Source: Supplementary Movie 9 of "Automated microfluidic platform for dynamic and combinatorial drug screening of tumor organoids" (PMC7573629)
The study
The authors build an automated microfluidic device that grows patient-derived organoids in Matrigel chambers, delivers programmed drug treatments and images the cultures live.

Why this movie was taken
It shows drug treatment of human pancreatic ductal adenocarcinoma organoids from patient 1, grown on the device before drug exposure. Five panels, left to right: Neg Ctrl (negative control); Gem 4 hr (gemcitabine for 4 h, then normal growth medium); Gem 72 hr (continuous gemcitabine); Gem+Pac (gemcitabine plus paclitaxel, probably the continuous 72 h treatment); Pos Ctrl (staurosporine). Stated doses are gemcitabine 100 nM and paclitaxel 10 nM. Phase contrast is grey; green is a caspase 3/7 reagent reporting apoptosis; red is propidium iodide, marking dead cells. Medium, with or without drug, was renewed at 48 h. 10× objective; the printed clock runs 0 to 80 hr over 21 frames (about 4 h apart), although the caption says 72-hour treatments. No scale bar is visible in the frames supplied.

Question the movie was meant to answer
How do organoid shape and the two fluorescent signals behave over time in each condition, and do the conditions differ?

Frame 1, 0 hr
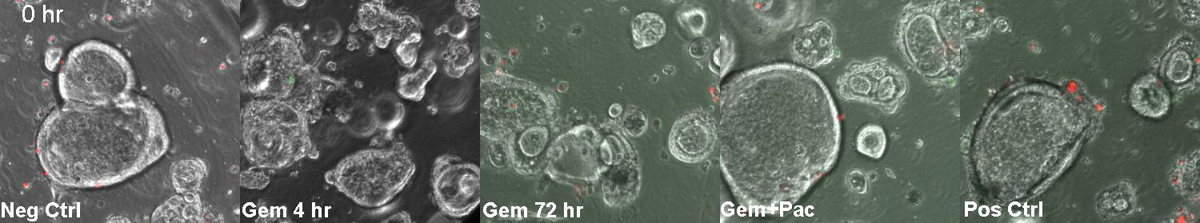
These are pancreatic ductal adenocarcinoma organoids: tumour cells that, in Matrigel, typically rebuild a duct-like epithelium, sealed by junctions around a lumen that swells as the cells secrete fluid and divide. The large negative-control and Gem+Pac organoids fit this plan best, with a smooth, phase-bright rim around a darker, granular interior, probably the epithelial wall seen edge-on around its lumen or shed contents. The large positive-control organoid has the same outline, but its wall is dimmer.

The drugs attack different parts of this system. Gemcitabine is incorporated into DNA and stalls replication, so it should hit cycling cells, often after a delay; the 4 h pulse tests whether brief exposure is enough. Paclitaxel stabilises microtubules and blocks mitosis, while staurosporine inhibits many kinases and triggers apoptosis broadly. The caspase 3/7 reagent reports executioner caspase activity, and propidium iodide enters cells whose membranes have failed.

At 0 hr the organoids look largely intact, with caspase signal limited to specks in Gem 4 hr and at the edges of small organoids in Gem+Pac and the positive control; the diffuse haze in the three right-hand panels is background, not apoptosis. Propidium iodide marks scattered dead cells in the gel and at organoid edges, including a cluster beside the large positive-control organoid, probably left from culture or loading. Gem 4 hr shows none at all, even on loose debris-like cells. Organoids differ widely in size and form, so each is best compared with its own start.

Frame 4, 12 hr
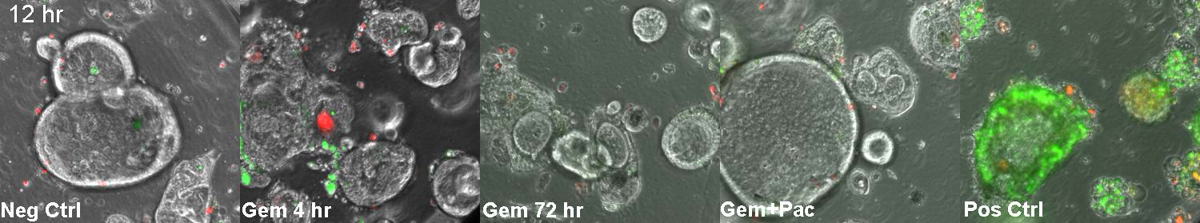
Staurosporine is driving the positive-control organoids into apoptosis, and in the large one the architecture fails before the caspase signal peaks. By 4 hr it has shrunk and lost its smooth wall while caspase 3/7 is still faint, probably because kinase inhibition disrupts the cytoskeleton and junctions and the lumen loses fluid. By 12 hr caspase activity fills the wall but largely spares the interior, supporting a living epithelium around a lumen or shed contents. Propidium iodide stays sparse there, so most membranes still hold; small neighbours were already caspase-positive by 4 to 8 hr, and a round one now carries both signals.

In Gem 4 hr, one focus is caspase-positive at 4 hr, double-labelled at 8 hr and propidium iodide alone at 12 hr. This fits apoptosis ending in membrane rupture, but no cell in that panel shows propidium iodide before 8 hr, and loose cells unlabelled at 4 hr then light up together. The dye probably arrived with the medium change after the pulse, so the time of rupture is uncertain. New caspase-positive cells line the gap between the irregular mass and a smooth-walled organoid by 12 hr. Continuous gemcitabine shows little comparable death, so this need not be a drug effect.

The large negative-control and Gem+Pac organoids still expand and round up, although one Gem 72 hr organoid folds inward. Replication or mitotic damage may not yet have become lethal.

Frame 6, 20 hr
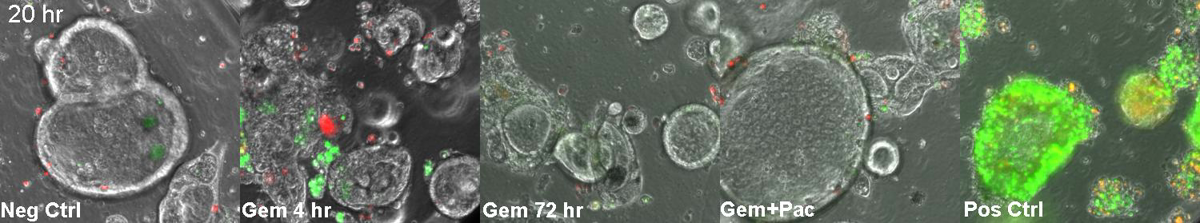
Staurosporine is now carrying apoptosis through most of the large positive-control organoid. Caspase 3/7 activity intensifies in the wall by 16 hr, and by 20 hr separate positive cells also appear across the centre. This qualifies my earlier reading: the centre is not just lumen or debris, but includes cells that respond later or belong to the epithelium above or below focus. The organoid shrinks no further and even spreads slightly, so the collapse came first. Propidium iodide is rising there but still weak and patchy, whereas smaller neighbours are widely double-labelled, so their membranes fail sooner.

The negative control keeps expanding, and its two lobes join more broadly, although a faint boundary leaves lumen fusion uncertain. A small organoid attached to the upper lobe loses the sharp wall between them by 20 hr, as if starting to fuse. The lower lobe gains a second caspase-positive spot by 16 hr and one in the upper lobe fades by 20 hr, probably ordinary cell turnover.

In Gem 4 hr, caspase-positive area about doubles beside and within the irregular mass. Continuous gemcitabine adds little death. In Gem+Pac, the large organoid still enlarges, and a neighbour with several cavities spreads until it meets another organoid, so remodelling continues; a small organoid pressed against the large wall gains caspase and propidium iodide foci.

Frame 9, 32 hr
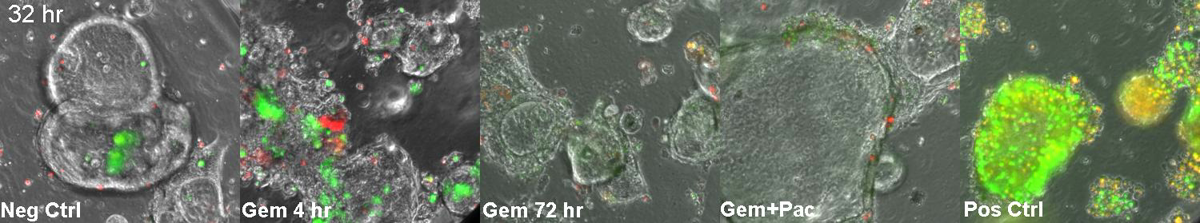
Fluid-filled lumens are failing and remodelling even without drug. In the negative control, the lower lobe collapses and folds by 24 hr while the upper stays inflated, so the boundary sealed two separate lumens, settling my doubt about fusion there. The wall probably leaked, then resealed, since the lobe partly refills by 32 hr; sudden collapse and re-expansion is known in other epithelial organoids [PMC7903752]. Its caspase-positive spots draw together and brighten several-fold during the collapse, so shed cells gather, and more may be dying or entering focus. The small attached organoid is absorbed into the upper lobe's wall by 24 hr.

In Gem 4 hr, an organoid joins the irregular mass by 24 hr. Caspase activity spreads, and a double-labelled patch appears by 32 hr, indicating late apoptosis; delayed gemcitabine damage or pre-existing decline could explain this. In Gem 72 hr, a smooth round organoid crumples between 28 and 32 hr with little caspase signal, so shape fails first; the organoid that folded by 12 hr now carries faint caspase signal.

The large Gem+Pac organoid still expands, but its rim dulls. Caspase signal gathers along it mainly where a small dying neighbour flattens against the wall, so it need not come from the large organoid itself; the neighbour with several cavities loses its partitions. Under staurosporine, propidium iodide now dots caspase-positive cells throughout, as apoptotic membranes begin to fail.

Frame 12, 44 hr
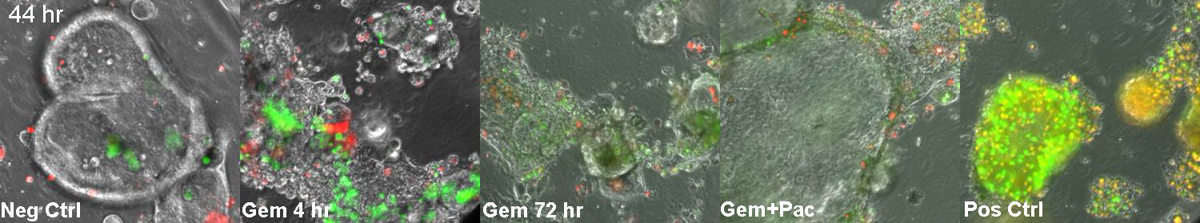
Intact epithelium is still remodelling in the negative control, while organoids in all three gemcitabine panels lose theirs. In the control, the lower lobe refills by 36 hr, then the partition recedes from one side. By 44 hr only a stub remains beneath a continuous outer wall, so the two lumens now appear joined, probably as cells of the double wall rearranged; in other organoids, fusing lumens join through an opening that widens [PMC7903752]. Its caspase-positive cells scatter and blur, as expected of shed cells drifting in fluid.

In Gem 4 hr, the smooth-walled organoid loses its rim by 36 hr and slumps into the mass, while caspase-positive clusters spread nearby. In Gem 72 hr, diffuse caspase signal strengthens in the organoid that folded by 12 hr, and from 36 hr appears in the round one that crumpled, as another organoid presses against it. Apoptosis thus follows shape failure in both; delayed replication damage is plausible. In Gem+Pac, the large organoid's expansion has largely stalled, and its neighbour becomes grainy and ill-defined with scattered propidium iodide.

Under staurosporine, caspase signal and shape have reached a plateau, but propidium iodide in the large organoid rises by about a third from 32 hr, so membranes are still failing.

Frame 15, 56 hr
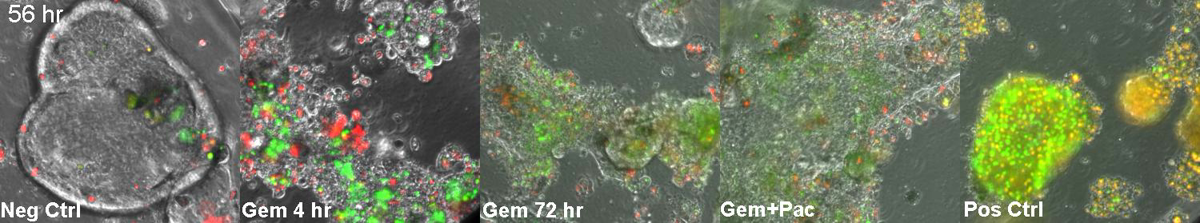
The large Gem+Pac organoid loses its epithelial wall. Its rim is still traceable at 48 hr but gone by 52 hr, leaving a grainy sheet continuous with its neighbour. Caspase signal there is faint and patchy and propidium iodide only scattered, so architecture again fails before widespread apoptosis. Weakened junctions or accumulated mitotic and replication damage are plausible causes, but medium renewal at 48 hr could have supplied the final stress.

In Gem 4 hr, caspase-positive patches break into smaller foci, while propidium iodide-positive cells multiply, some double-labelled, as expected when apoptotic membranes fail. The step after 48 hr could partly reflect fresh dye, if the new medium carried it. In Gem 72 hr, caspase signal spreads through the irregular mass, and the once-round organoid that crumpled breaks into separate cells, some double-labelled, beside a strongly caspase-positive body. The neighbouring folded organoid instead rounds up again, so its folding was not final.

The negative control keeps swelling behind an intact wall; its shed cells clump, some now double-labelled. A faint arc persists between the lobes, so my joined-lumen reading is less certain. Staurosporine-treated organoids are now near plateau in both signals.

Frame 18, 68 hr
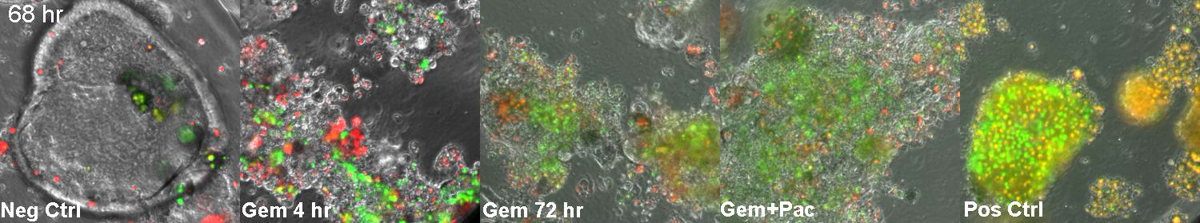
Apoptosis is now catching up with the tissue collapse in Gem+Pac. Caspase 3/7 activity strengthens gradually across the grainy sheet through 68 hr, as many small foci over a diffuse signal. Propidium iodide rises with it, its labelled area about tripling since 56 hr and increasingly overlapping caspase signal, so membranes are failing soon after caspase activation. Executioner caspases therefore rise well after the wall was lost; this fits accumulated replication and mitotic damage, though cells that have lost epithelial attachment may also die for that reason.

In Gem 72 hr, the re-rounding of the folded organoid was brief: it crumples again by 60 hr and merges with its caspase-positive neighbour, where propidium iodide then increases as membranes fail. In Gem 4 hr, several caspase-positive patches shrink while propidium iodide persists, suggesting those cells are passing their caspase peak. The staurosporine-treated organoid shifts modestly toward double labelling, without changing shape.

The negative control keeps most of its wall and a faint internal partition, but a fold deepens beside a notch where dying cells gather, with a new caspase-positive focus nearby by 68 hr. Local shedding or the start of another leak could explain this.

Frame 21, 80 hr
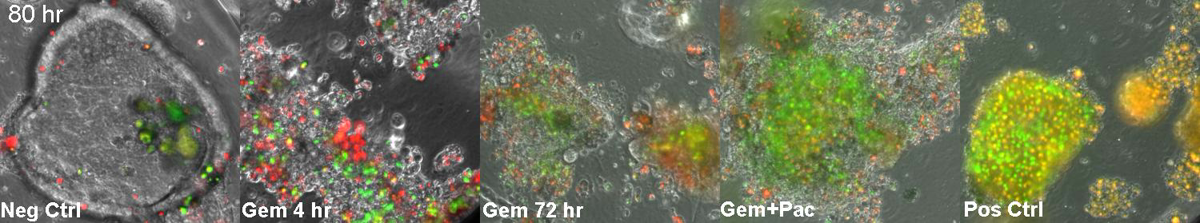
In Gem+Pac, executioner caspase activity strengthens and concentrates in the centre of the collapsed sheet, where much of it now overlaps propidium iodide, so membranes there are failing too. The loosened margin carries little caspase signal and scattered cells with propidium iodide alone, probably already past their caspase peak. The central cells may be dying later, or drawing together. In Gem 4 hr, caspase-positive patches dwindle while propidium iodide-positive cells persist, and in Gem 72 hr caspase signal falls in the irregular mass. Cells past their caspase peak probably explain both, with no visible epithelial recovery even after the brief pulse.

The negative control keeps its wall, so the suspected leak did not become a collapse. Its internal arc fades, favouring joined lumens, and caspase signal rises among the clustered cells inside, one cluster becoming double-labelled as its membranes fail. The staurosporine-treated organoid shifts slightly further toward double labelling.

Across these fields, staurosporine kills early and broadly, while organoids in all three gemcitabine regimens lose epithelial structure later. Structure clearly fails before most caspase activation in the large Gem+Pac organoid and in a Gem 72 hr organoid; in Gem 4 hr the two advance together. Single fields and different starting organoids cannot rank those regimens.

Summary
Pancreatic tumour cells form a sealed epithelium around fluid-filled lumens, so organoid shape reports wall integrity, while caspase 3/7 and propidium iodide report apoptosis and membrane failure. Undrugged organoids remodel without widespread death: a small organoid fuses into the upper lobe by 24 hr, and the lower lobe collapses at 24 hr, refills by 36 hr, and probably joins its lumen to the upper one from 44 hr. Staurosporine acts fastest. Small organoids are caspase-positive by 4–8 hr; the large one shrinks by 4 hr, caspase activity fills its wall by 12 hr and most of it by 20 hr and plateaus near 32 hr, while propidium iodide dots caspase-positive cells from about 24 hr and keeps rising.

Gemcitabine-treated organoids fail later, plausibly because replication damage takes time to become lethal. In Gem 4 hr, caspase activity spreads from 12 hr as smooth-walled organoids slump into a mass by 44 hr; propidium iodide dominates by 80 hr. In Gem 72 hr, a round organoid crumples at 28–32 hr, before its caspase signal rises from 36 hr. In Gem+Pac, the large organoid swells, stalls by 44 hr, loses its wall at 48–52 hr, and shows strong, increasingly double-labelled caspase activity in its centre by 80 hr.

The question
The movie answers partly. Conditions clearly differ between extremes: the negative control keeps a continuous outer wall and local death apart from its transient collapse (0, 24, 44, 80 hr), while staurosporine produces early, broad apoptosis (20 hr) moving toward double labelling (24–80 hr). All three gemcitabine regimens replace walled organoids with grainy masses (44–80 hr). Caspase area peaks near 52 hr in Gem 4 hr and 68 hr in Gem 72 hr, each at roughly an eighth of the field; in Gem+Pac it rises latest and is still highest, over a quarter, at 80 hr. Ranking these regimens is not possible: each is one field, starting organoids differ, background differs between panels, and Gem 4 hr held irregular organoids and a caspase-positive spot at 0 hr. Propidium iodide labels nothing in Gem 4 hr until 8 hr, after its medium change, so early membrane failure there cannot be timed. Medium renewal at 48 hr may also have contributed.

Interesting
First, epithelial architecture fails before most caspase activation in the large Gem+Pac organoid and the crumpling Gem 72 hr organoid. Junction failure may come first, with loss of attachment adding to death. I am fairly confident of the order and unsure of the cause. Imaging junction and actin reporters every few minutes, with and without a caspase inhibitor, would test this.

Second, the undrugged lower lobe collapses and refills while its neighbour stays inflated, then the partition recedes. This suggests leak, resealing and lumen fusion, behaviours reported in other epithelial organoids [PMC7903752]; drug-free organoids from the same patient also shrink, re-expand and absorb small neighbours in the study's growth movie. Shape collapse alone is therefore not proof of drug injury. Collapse is clear; fusion of the two lobes is probable, since a faint arc persisted late. Dye injected into one lumen, with confocal imaging, would test it.

Third, organoids in Gem 4 hr show no visible recovery in drug-free medium. A brief pulse may commit cells to death, or these organoids were already declining; my confidence is low. Replicate pulses with matched vehicle controls, DNA-damage staining and regrowth assays would separate these.

